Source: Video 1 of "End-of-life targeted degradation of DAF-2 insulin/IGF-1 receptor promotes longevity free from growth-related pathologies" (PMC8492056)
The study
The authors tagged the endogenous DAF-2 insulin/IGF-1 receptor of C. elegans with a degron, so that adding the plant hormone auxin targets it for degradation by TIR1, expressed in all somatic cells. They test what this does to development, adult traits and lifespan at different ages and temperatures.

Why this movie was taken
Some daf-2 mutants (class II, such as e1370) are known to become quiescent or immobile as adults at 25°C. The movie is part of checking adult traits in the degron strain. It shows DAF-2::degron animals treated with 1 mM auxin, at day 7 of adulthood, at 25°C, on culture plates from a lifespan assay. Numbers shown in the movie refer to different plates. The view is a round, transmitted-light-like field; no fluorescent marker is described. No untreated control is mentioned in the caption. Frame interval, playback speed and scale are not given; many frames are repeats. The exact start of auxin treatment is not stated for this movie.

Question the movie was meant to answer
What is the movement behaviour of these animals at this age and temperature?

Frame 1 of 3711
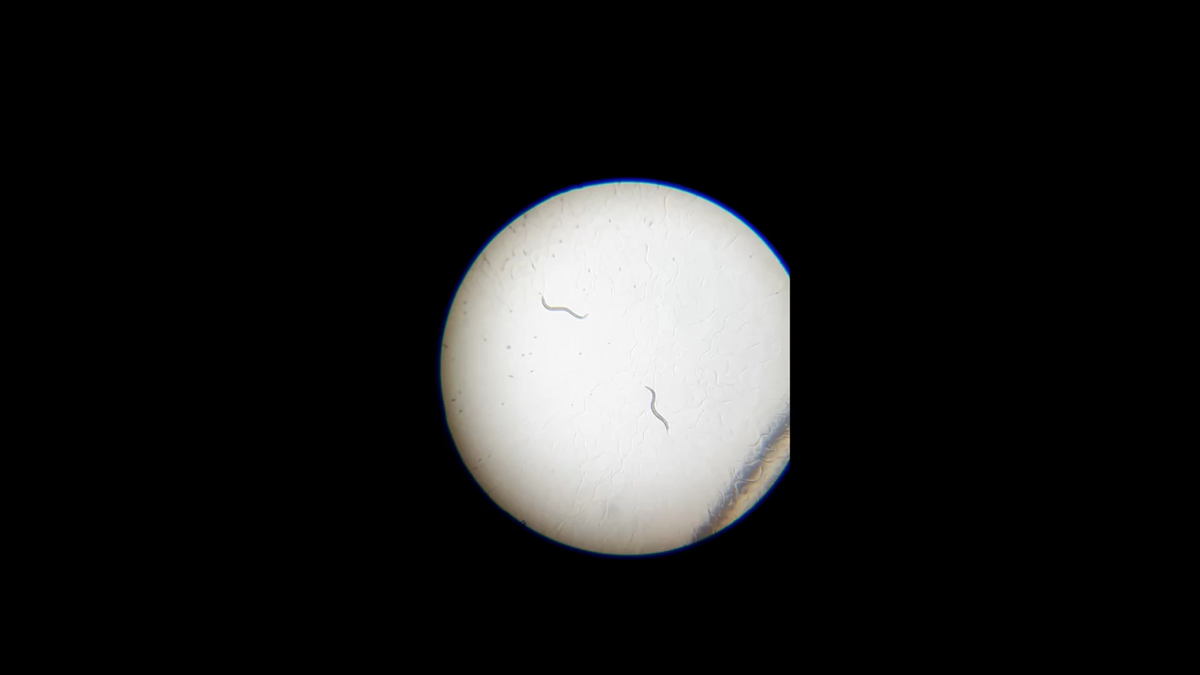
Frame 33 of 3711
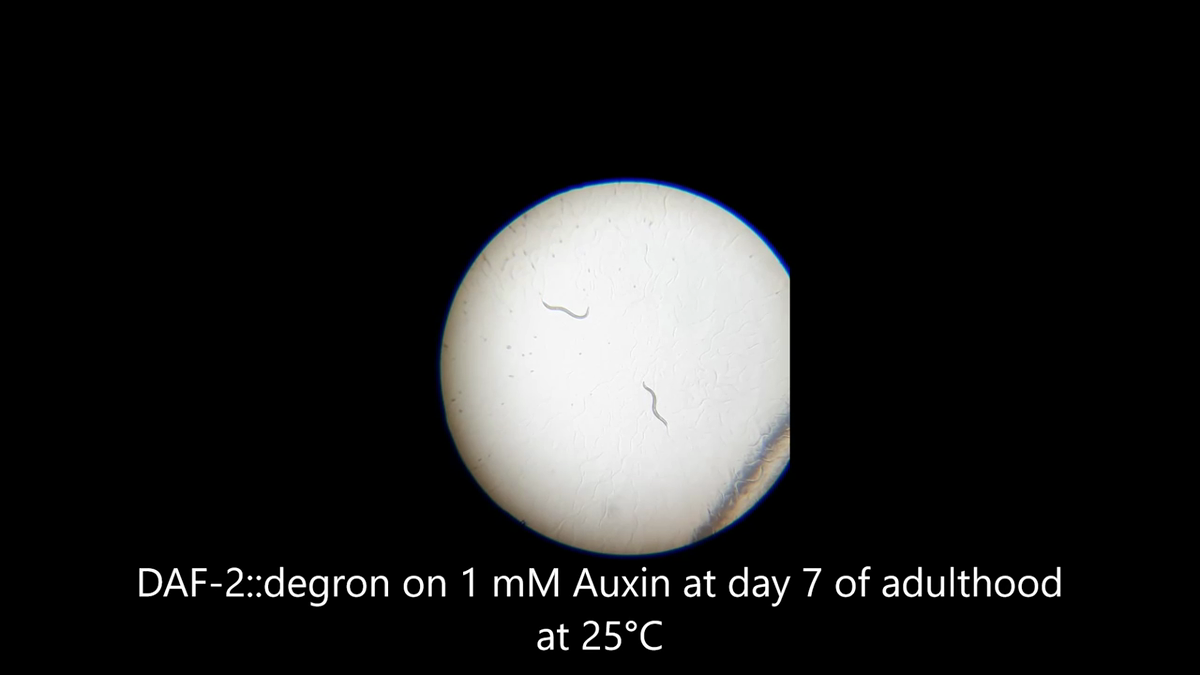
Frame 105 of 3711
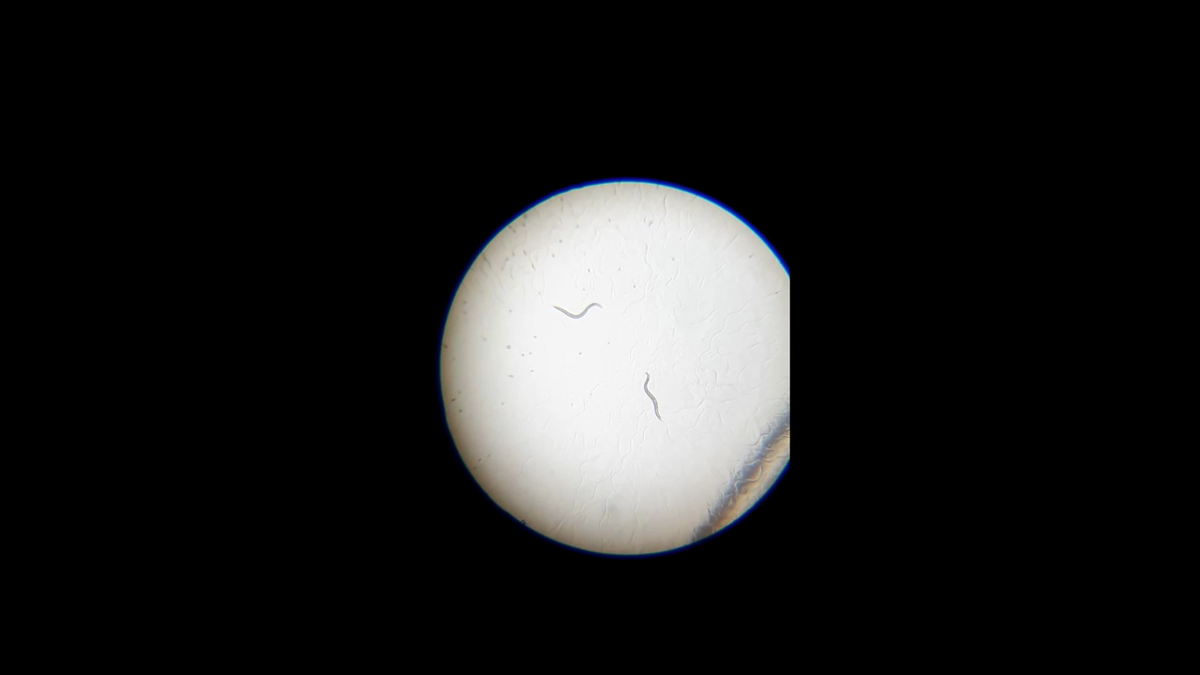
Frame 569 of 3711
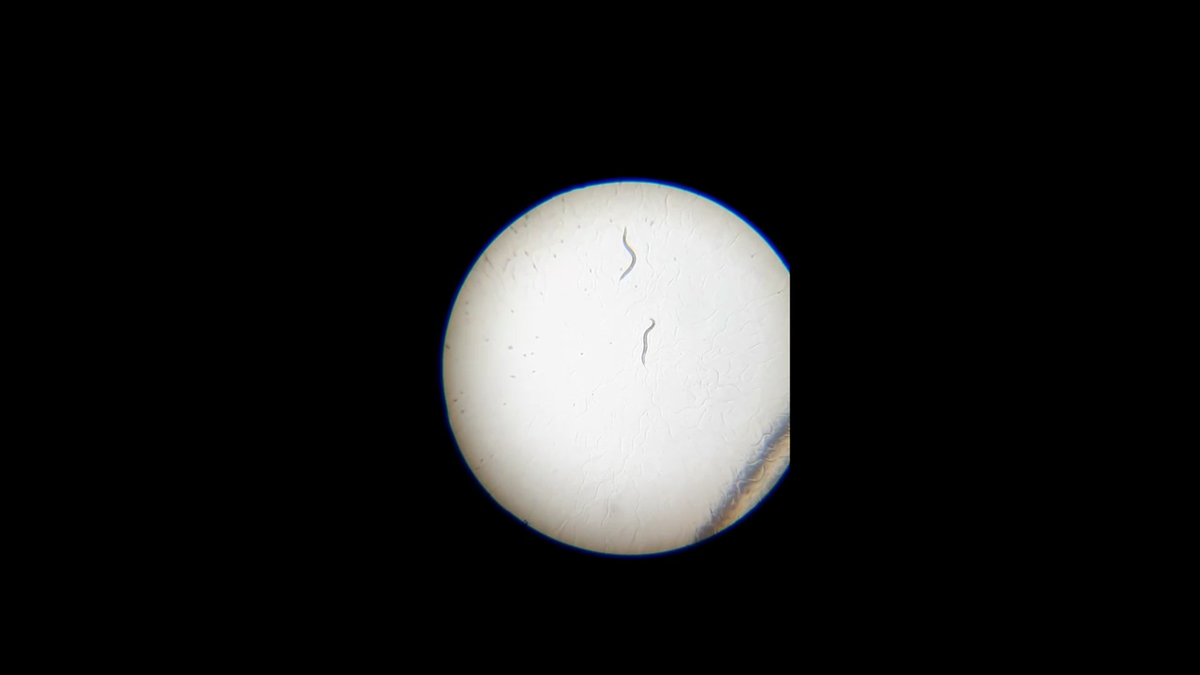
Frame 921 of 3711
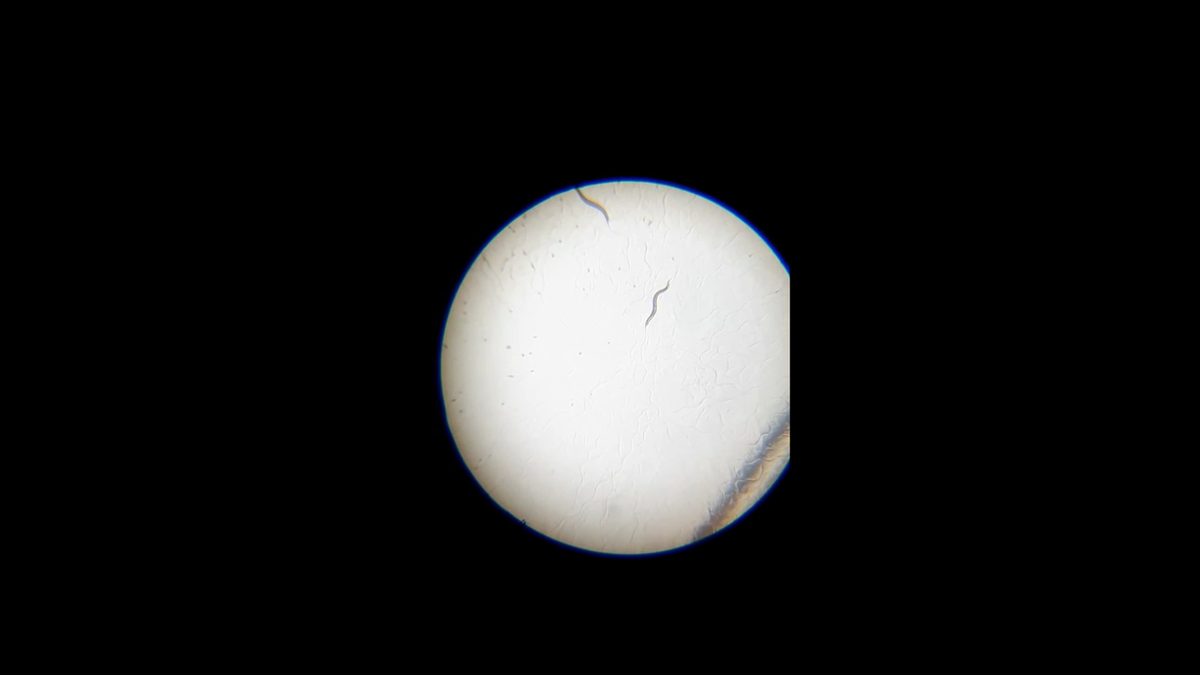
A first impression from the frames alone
Every animal that could be followed moves, despite conditions in which class II daf-2 mutants can become quiescent. Seen: all 11 animals slide, bend or change direction at some point, and plate-1 worms each travel more than about two body lengths. Known (background): class II alleles such as e1370 can become immobile as adults at 25°C. Inference: losing receptor protein may not be equivalent to carrying a class II mutant receptor, so quiescence could need an altered receptor, loss during development, or loss in cells where TIR1/auxin depletion is weak (for example some neurons). No control, depletion readout or random choice of fields is shown, and filming may have favoured active animals.

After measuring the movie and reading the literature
Worms depleted of insulin receptor still crawl
All eleven week-old adult worms in this film, whose insulin receptor was partly destroyed with a plant hormone at warm temperature, move at some point, as the authors themselves report using this very video.

What could not be tested comes first: there is no control, no e1370, no time base, no census and no receptor measurement for these animals. The film can show that worms move; it cannot show why.

The question was whether adults depleted of the DAF-2 insulin receptor become still at 25°C, as class II daf-2 mutants can. In three fields, 11 of 11 visible animals move at some point. The block from frame 1863 is the plate-2 clip played again and is not a second sample. After correcting for plate movement, seven worms could be tracked: they shift 53 to 112 px net, about one to two body lengths, where static dust shifts 3 px at most. Four more were judged by eye: one slides out at the edge, and three huddled on the lawn bend, slide and regroup.

Movement is not brisk everywhere. Three of the seven tracked worms pause, the worst in a quarter of the windows, for up to about 150 frames. The huddle goes nowhere as a group, and one of its worms is almost still for a long stretch before crawling away. Constant immobility is excluded for these 11; intermittent quiescence is not.

This is the authors' own conclusion: no immobility seen at 25°C or in 20°C lifespan assays, citing this video and contrasting e1370. The figures viewed hold only activity in arsenite at 20°C, which agrees.

The cause is inference. The likeliest, about even odds, is incomplete depletion: whole-worm DAF-2 falls only about 40% in young adults, and gonad shrinkage is milder than in e1370. Against it, the same treatment forces dauer entry at all temperatures and at 20°C lengthens life beyond e1370. Spared neurons is less likely, since neuronal depletion itself gives egg retention and gonad shrinkage. An altered mutant receptor, a need for early loss, or choice of active animals all remain open.

'Not immobile' is also weaker than 'normal'. An independent degron strain bends less at day 1 and more at day 13 than controls, at 20°C (PMC9381905). A later preprint reports that such animals sometimes answer touch only after 5-10 seconds (PMC13104923). e1370 movement also depends on food (PMC4656132), and the slowest worms here sit on the lawn.

Verdict: the observation is right for the 11 animals filmed and already in the source paper; the mechanism is reasonable but untested. Interest is low.

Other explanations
(1) Selection or handling: active animals were filmed, or moving the plate and lighting it roused them, or the film is too short to catch long quiet bouts. For: 11 animals, no census, no control, plate visibly moved on plate 3, and 3 of 7 tracked worms pause. Against: the authors state they saw no immobility at 25°C or in 20°C lifespan assays. 20% as the main explanation.
(2) Altered class II receptor has a qualitative effect that loss of protein lacks. For: immobility is absent although 20°C lifespan exceeds e1370. Against: other class II traits do appear after depletion. 15%.
(3) Immobility needs low DAF-2 before L4. For: lifespan animals meet auxin at L4; the start for this movie is not stated. Against: other adult traits appear without early depletion. 10%.
(4) Food setting: e1370 prefers food to exploring (PMC4656132), and here the slowest animals are on the lawn. Against: plate-2 animals on the lawn travel 72 px or more. 5%.
(5) Drift or replay artefact as the source of motion: excluded.

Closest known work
Nearest: PMC8492056 itself (opened), same result, same movie, same contrast with e1370. Nothing in the observation is left as new beyond the replay, the pauses and the counts.
PMC9381905 (Roy 2022, opened): independent DAF-2 degron, ubiquitous TIR1, auxin from L4, 20°C, body bends in liquid lower at day 1 and higher at day 13 than controls, like e1370; neuronal depletion reproduces the day-1 drop; low residual fluorescence. Same: adults move. Differs: counted, with controls, 20°C, liquid; it speaks against 'movement is normal'.
PMC13104923 (2026 preprint, opened at keyword passages): DAF-2 degron worms sometimes answer touch only after 5-10 s, then move normally; mentions dauer-like immotility in class 2 mutants. Differs: touch-evoked, longitudinal; qualifies 'no immobility'.
PMC11335714 (keyword passages): late-life depletion slows later loss of locomotion.
PMC9596710 (keyword passages): intestine-specific; no quiescence passage returned.
PMC4656132 (keyword passages): on-food assays underestimate e1370 movement.
Gems 1998 and Ewald 2018 known only through the source paper; not opened.

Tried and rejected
Plate drift as the source of motion: rejected (registration; specks). Extra plate-2 footage as a second sample: rejected, replay. Replay inside plates 1 and 3: no consistent offset found. 'All move continuously': rejected, 3 of 7 tracked worms pause and the clump stays put. Speeds: not possible without time base and scale. Automatic splitting of the plate-3 clump: not achieved, judged by eye. First tracking of the right plate-1 worm failed from a bad seed and was redone. No control, e1370 or immobile worm exists in the film, so the pause measure was set against static specks only.

